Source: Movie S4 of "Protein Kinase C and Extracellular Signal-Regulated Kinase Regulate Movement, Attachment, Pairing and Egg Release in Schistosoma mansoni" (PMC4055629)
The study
The authors map active protein kinase C (PKC) and ERK in the parasite, and treat live adult worms in culture with drugs that alter these kinases to look for effects on the whole animal.

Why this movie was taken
Adult worms, recovered from mice and placed in culture wells as male-female pairs, were kept at 37°C in medium with the PKC inhibitor GF109203X, renewed daily. Four panels, by dose: 1 µM (top left), 5 µM (top right), 20 µM (bottom left), 50 µM (bottom right). There is no untreated panel; controls are in another movie. Ordinary colour video through a dissecting microscope, with no fluorescent marker. Clips were taken at 1, 24, 48, 72 and 96 h, with the time printed above each panel, so this is not one continuous recording. Frame interval and scale are not given. The last frame is dark and degraded.

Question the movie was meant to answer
How do the worms look and behave at each dose, and does this differ with dose or time in the drug?

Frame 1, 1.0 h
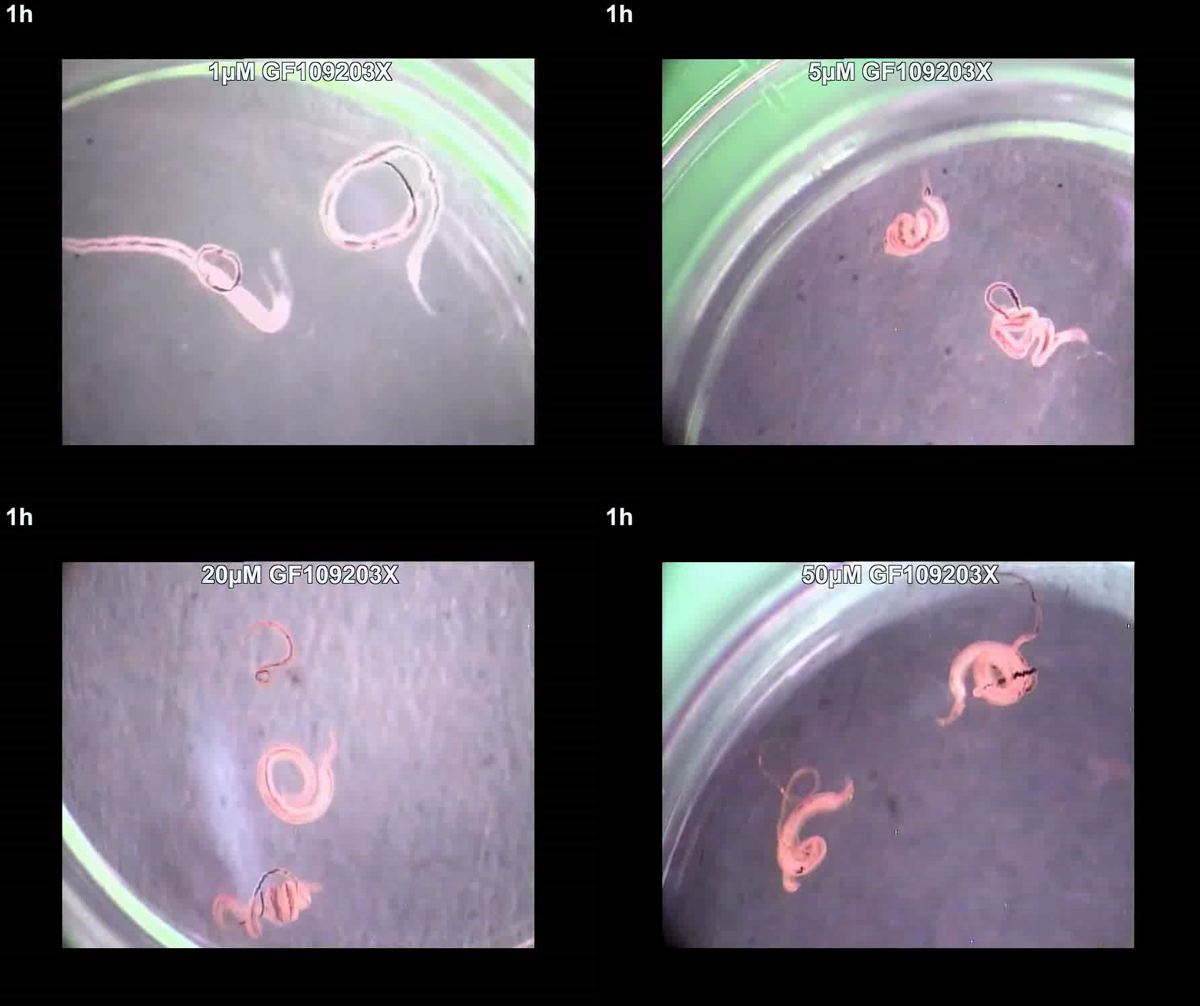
The system is the adult schistosome couple: a broad, muscular male folds his body into a ventral gynaecophoric canal that holds the slender female. Circular and longitudinal body-wall muscle under nervous control drives bending, coiling and the male's grip, while oral and ventral suckers anchor the worms. The female's dark line is most likely her gut, filled with haemozoin from digested blood. In other animals PKC tunes neuromuscular transmission and muscle contraction, so inhibiting it could disturb posture, movement, attachment and pairing. GF109203X competes with ATP at the kinase site, and at tens of micromolar it probably hits other kinases too.

After one hour, posture already seems to vary with dose. At 1 µM, one male is stretched out with a small loop of his female outside and a slender, faint end bent upward; the other is thrown into a single wide ring. At 5 µM, the couples are packed into tight coils but appear still joined. At 20 µM, a thin, dark worm, probably a female, lies free beside a ringed male, while another couple is tangled. At 50 µM, the males look short, thick and curled, with long stretches of female outside. This could mean stronger muscle contraction and a loosening hold, but untreated couples in the control movie also curl into a ring and leave a female end outside, so tight coils and the lone female are better evidence than exposure alone, and one view cannot establish paralysis.

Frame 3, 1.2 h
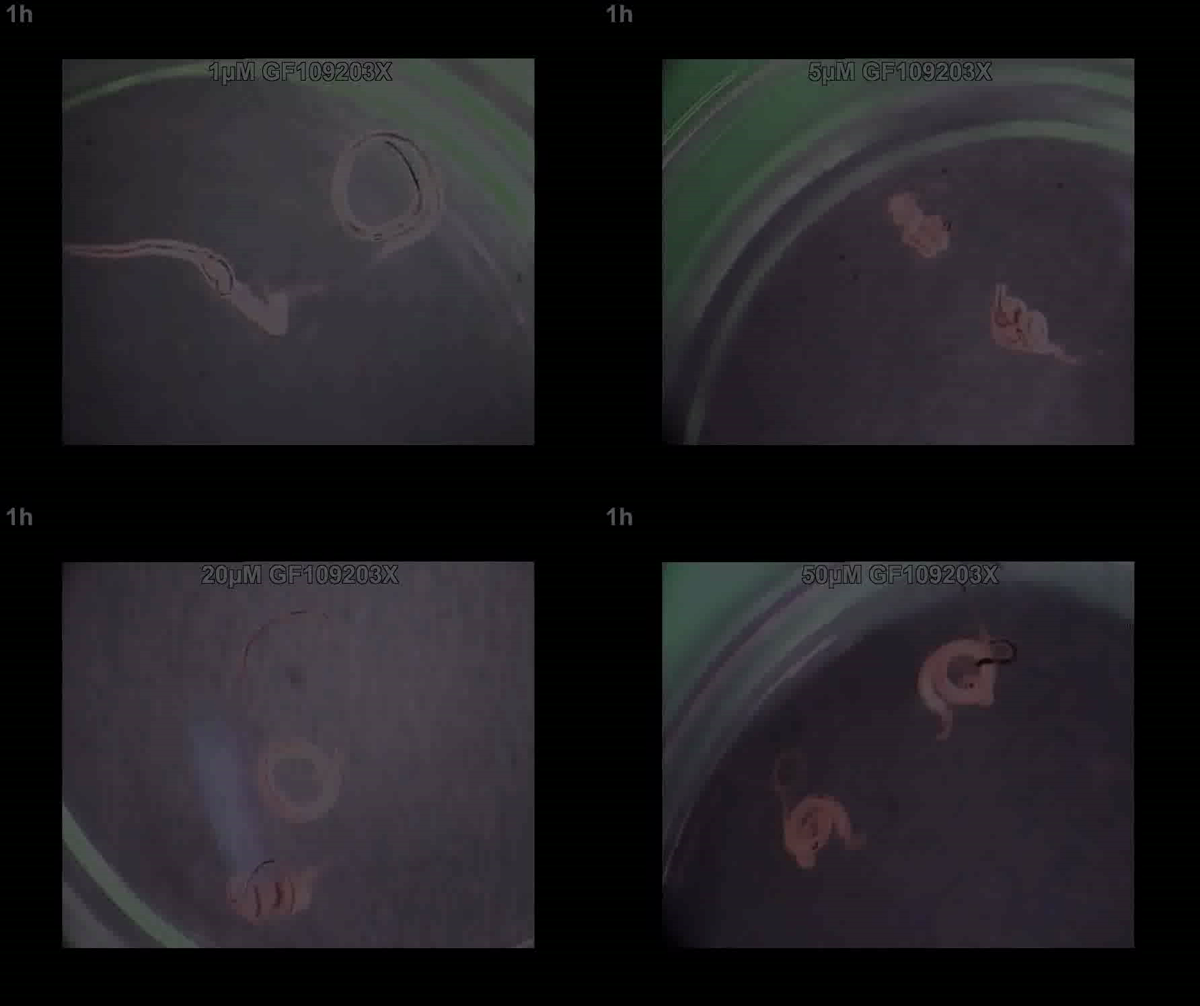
The neuromuscular system can put the worms into quite different postures at every dose within the 1 h clip. The opening view appears to be out of sequence with the dim one that follows, because all four panels change at once, so the two show the range of movement but not its direction. At 1 µM, the ringed male holds his free end either trailing or tucked against his body, and the other male points his slender end up or forward. At 5 µM, both couples are looser in one view and packed tighter in the other, with a female's loop out in one only. At 20 µM, the unpaired thin worm is either a short hook or a long arc, so she can bend and extend, while the neighbouring male is a ring in both.

Even at 50 µM, one male is seen both as an open hook and as a tighter curl, and the females' exposed lengths differ. Fixed contraction is therefore unlikely there, and exposed loops alone do not show a failing grip. PKC inhibition has probably altered posture or coordination rather than abolished contraction, although two views cannot give order or rate.

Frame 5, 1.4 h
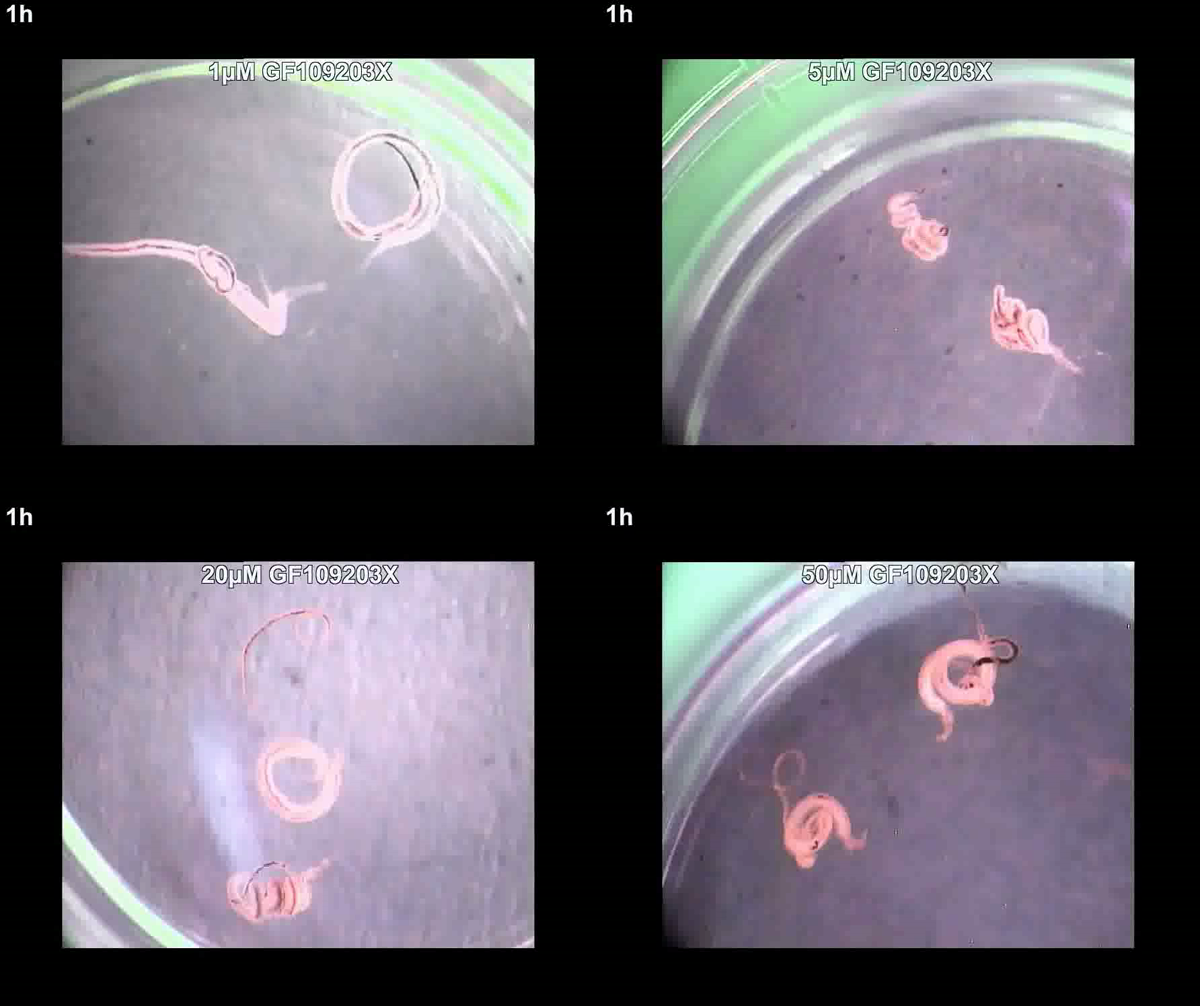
Every couple holds the posture it had a moment ago, which suggests that body-wall muscle tone is keeping both the coils and the pairings in place. The 1 µM female's exposed loop, the 5 µM knots and the male curls at 20 and 50 µM are all essentially unchanged, so no worm at any dose clearly moves here.

With the fade lifted, the unpaired female at 20 µM is seen as a long arc whose pale end curls back into a small loop. Thin, pale female ends also show beyond both males at 50 µM, probably because these stretches hold little gut pigment and were lost in the dim image. At 1 µM, the extended male's faint, forked tip is also resolved, most likely his slender forebody with its sucker. Such brief stillness, shared by the lowest dose, does not show paralysis.

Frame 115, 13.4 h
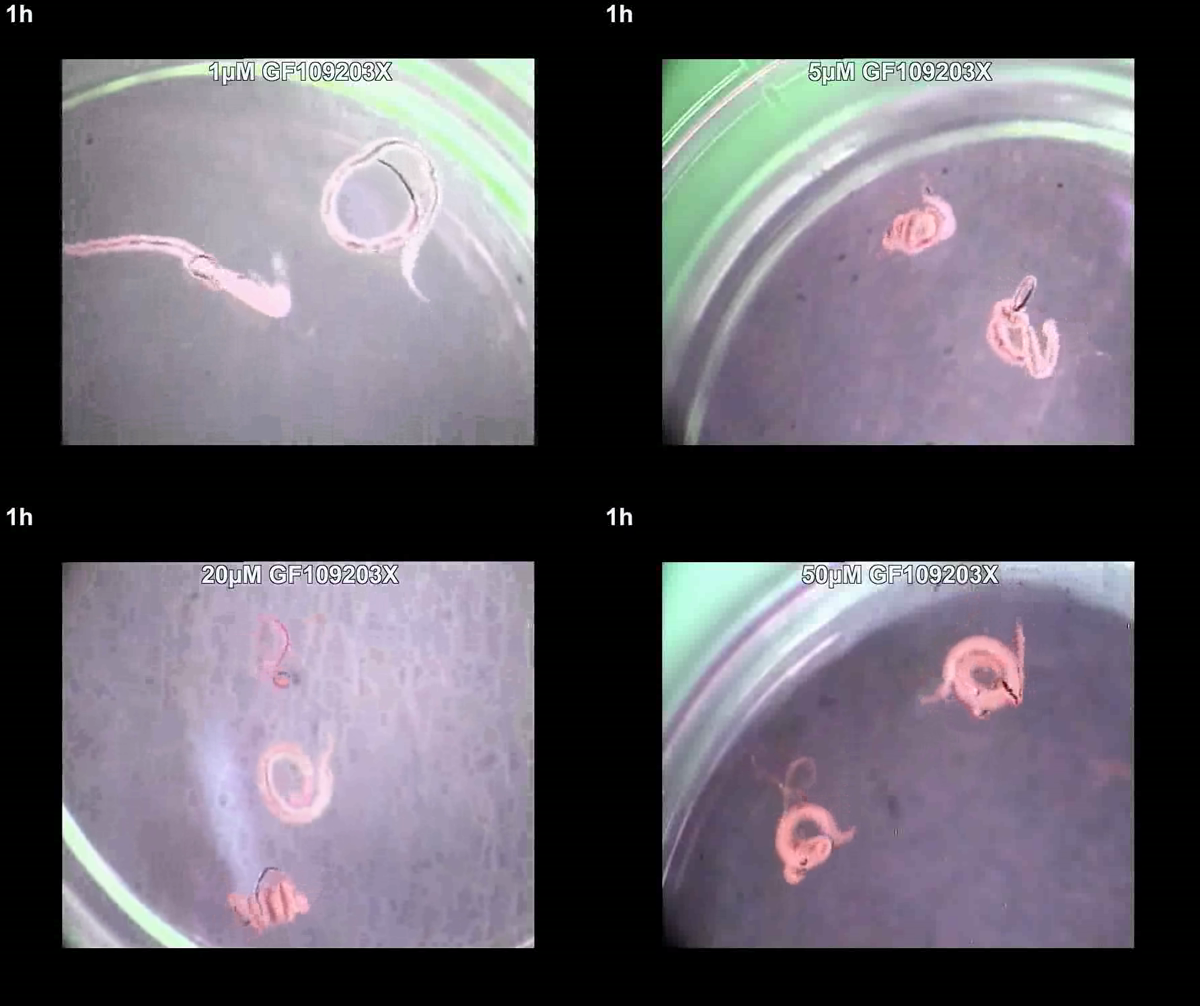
At one hour, PKC inhibition has not stopped neuromuscular activity at any dose: body-wall muscles still shorten and relax. The clock remains at 1 h, so these movements probably span seconds. At 50 µM, one male unfolds into an open hook, then recoils; the other opens and closes back into a ring as his partner's dark, exposed loop is drawn in toward him. That probably combines her bending with his changing hold, and shows her exposure is reversible.

The unpaired female at 20 µM shortens stepwise from a long arc to a short hook with a small end loop, while the neighbouring male keeps his ring and moves mainly his ends. At 5 µM, one couple knots up and the other pushes out a female loop. At 1 µM, the ringed male swings an end outward, and the extended male sweeps his slender forebody upward before drawing it in, so that region is under active control.

The stillness I noted at 50 µM was therefore only a pause. Couples bend and coil largely in place, without clear crawling. An untreated couple in the control movie at 1 h also curls in place, so this alone is not a sign of the drug; the tight, many-turn coils are what differ.

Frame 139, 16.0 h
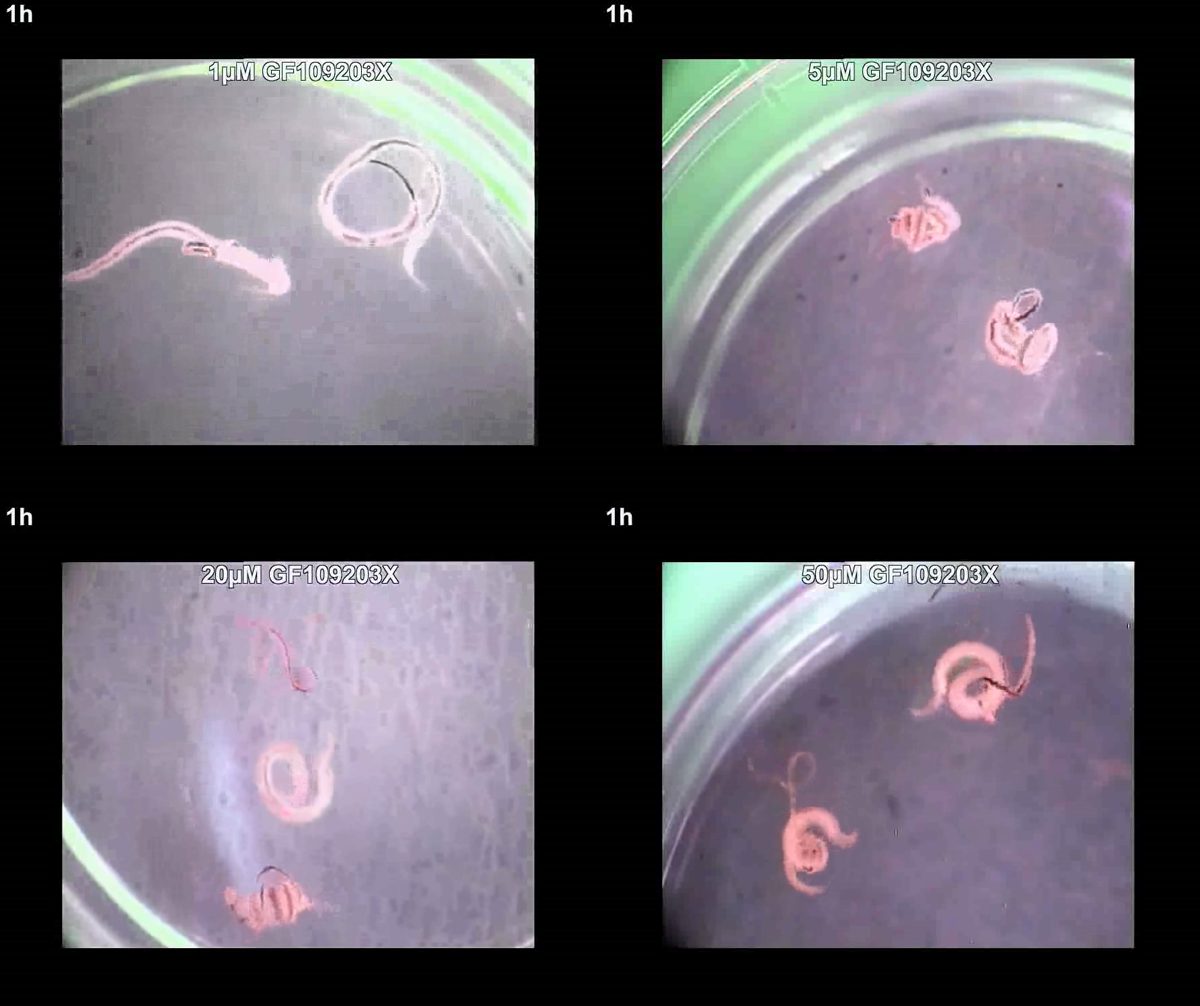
Body-wall muscle is still bending the worms at every dose, mostly one stretch of the body at a time. The clock still reads 1 h. At 1 µM, the extended male gradually arches his slender half while his partner's exposed loop flattens against him, and his forebody stays drawn in to a short stub; the ringed couple barely moves. At 5 µM, one male folds his free arm into a closed loop, probably by shortening longitudinal muscle along one side.

At 20 µM, the lone female opens her hook into a straighter line with one end still bent, reversing her earlier shortening, while the male beside her keeps his ring. At 50 µM, one male winds part of his body into a tight spiral as an end emerges as a hook. The other couple's female extends a longer free end, so she still moves even where his grip leaves her exposed.

The pale patch beside the 1 µM male, which lingers and then vanishes, is only a compression trace of where the forebody had been; the sweep and withdrawal before it were real movement.

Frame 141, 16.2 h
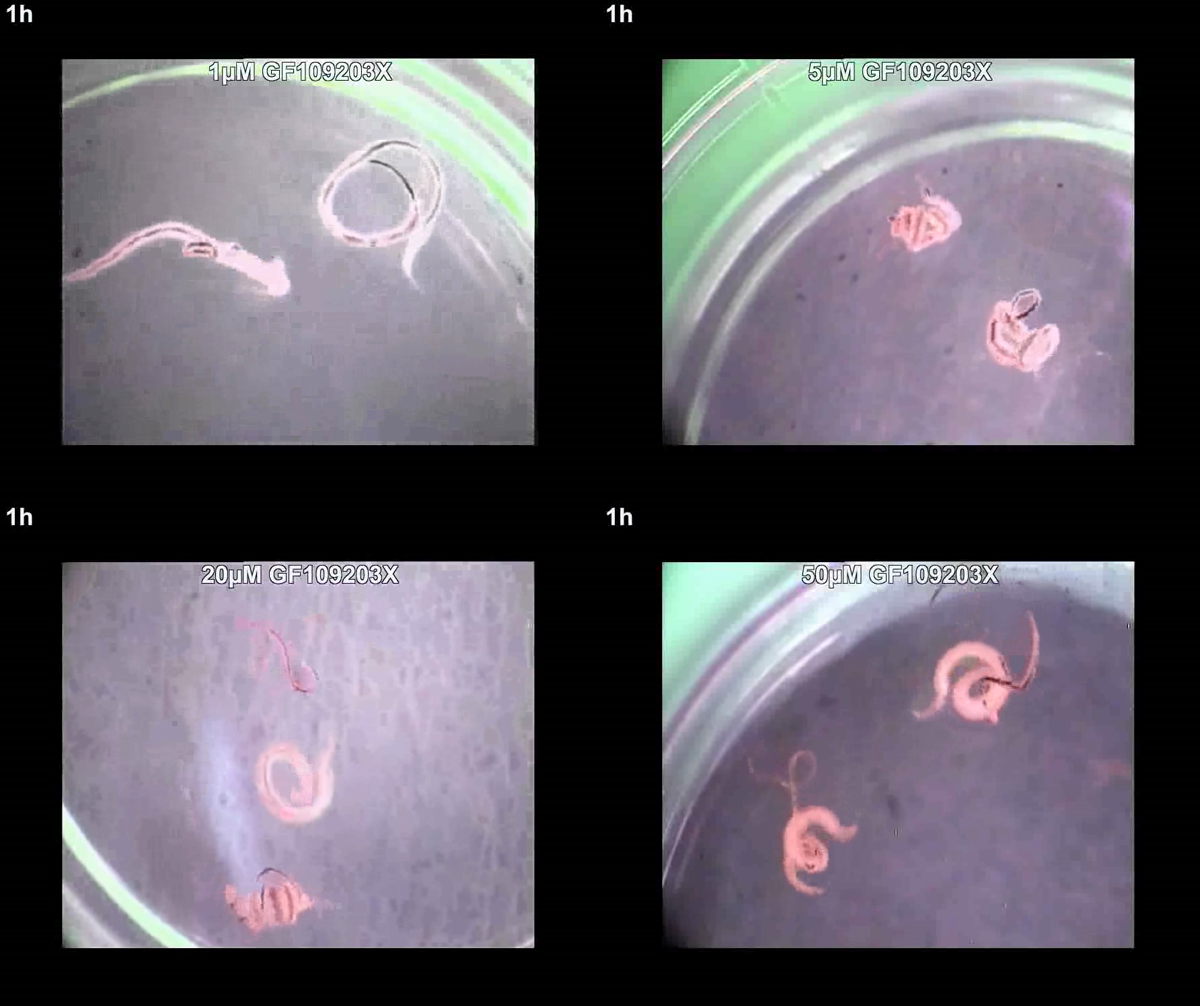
The couples mostly hold their postures over this interval, with the clock still at 1 h, so probably only a fraction of a second has passed. Resting tone in the body-wall muscle probably keeps the males' rings and coils in shape, and every couple that was joined still is. The clearest movement is at 50 µM, where the upper male's curl loosens slightly, opening the gap between his turns, while his exposed female bows her free end slightly outward. Because both move together, she may be carried by him, bending with her own muscles, or both.

At 5 µM, the lower male's folded arm shifts by an amount too small to call a new contraction. At 1 and 20 µM, the worms, including the lone female, are essentially unchanged. Such brief stillness, shared by the lowest dose, says nothing about paralysis and does not separate the doses.

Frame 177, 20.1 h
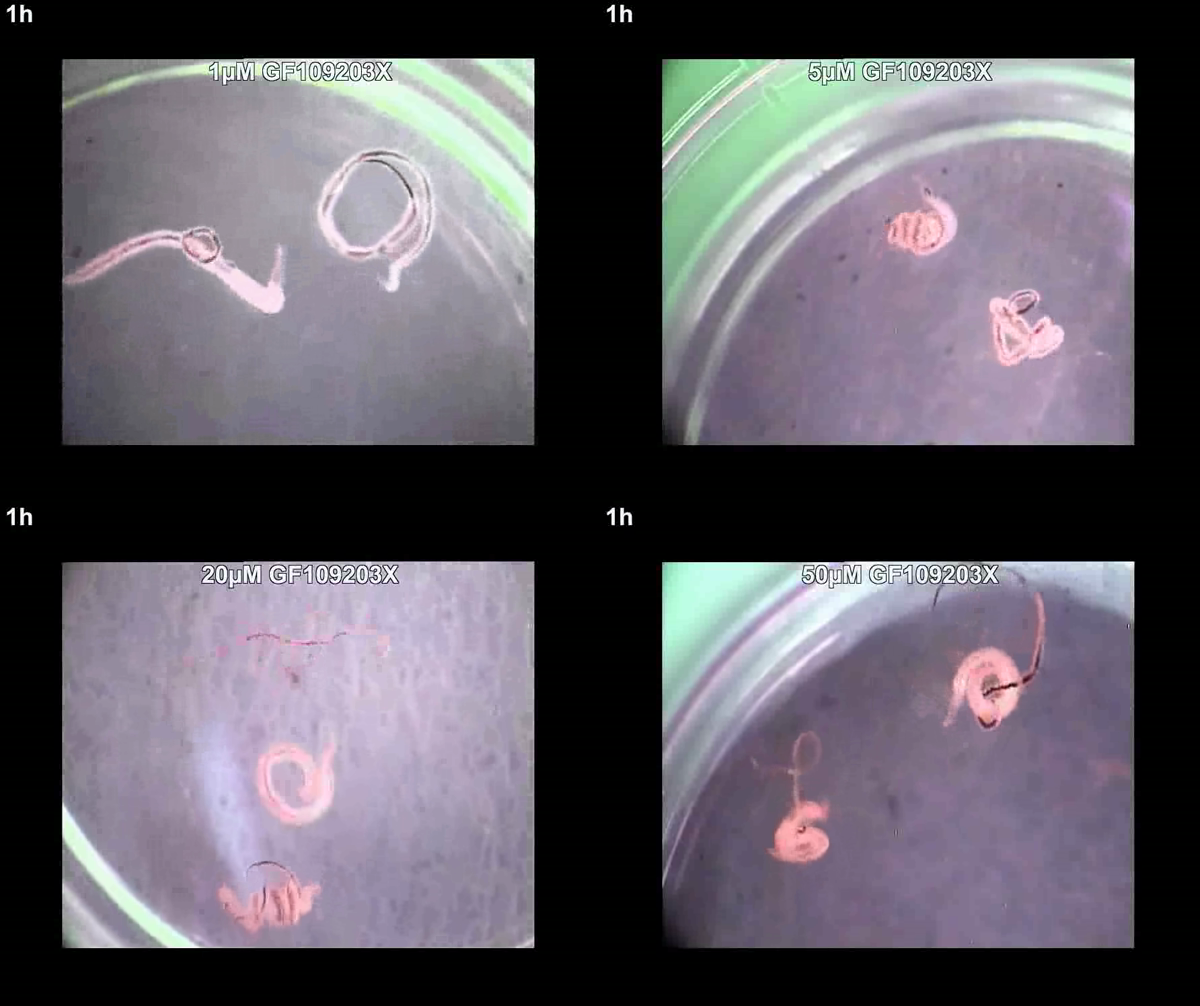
Body-wall muscle is still bending and lengthening parts of the worms at every dose, with the clock at 1 h. At 1 µM, the extended male steadily pushes out a slender end, probably his forebody, from a short stub into an upright projection. Such lengthening would need circular muscle to squeeze while longitudinal muscle relaxes. His partner's exposed loop rounds open, and the ringed male sweeps in his free end. At 5 µM, the lower male's folded arm opens and refolds the couple into a triangle.

At 20 µM, the lone female keeps her bent shape for most of the interval, then straightens abruptly at the end; the ringed male beside her stays almost still. At 50 µM, the upper male uncurls into an arch and then closes into a ring, while the lower male tucks his ends into a compact coil and his partner's loop remains outside. Even there, the coil is reversible. Curling seems favoured over extension, but without controls this remains only a possible drug effect.

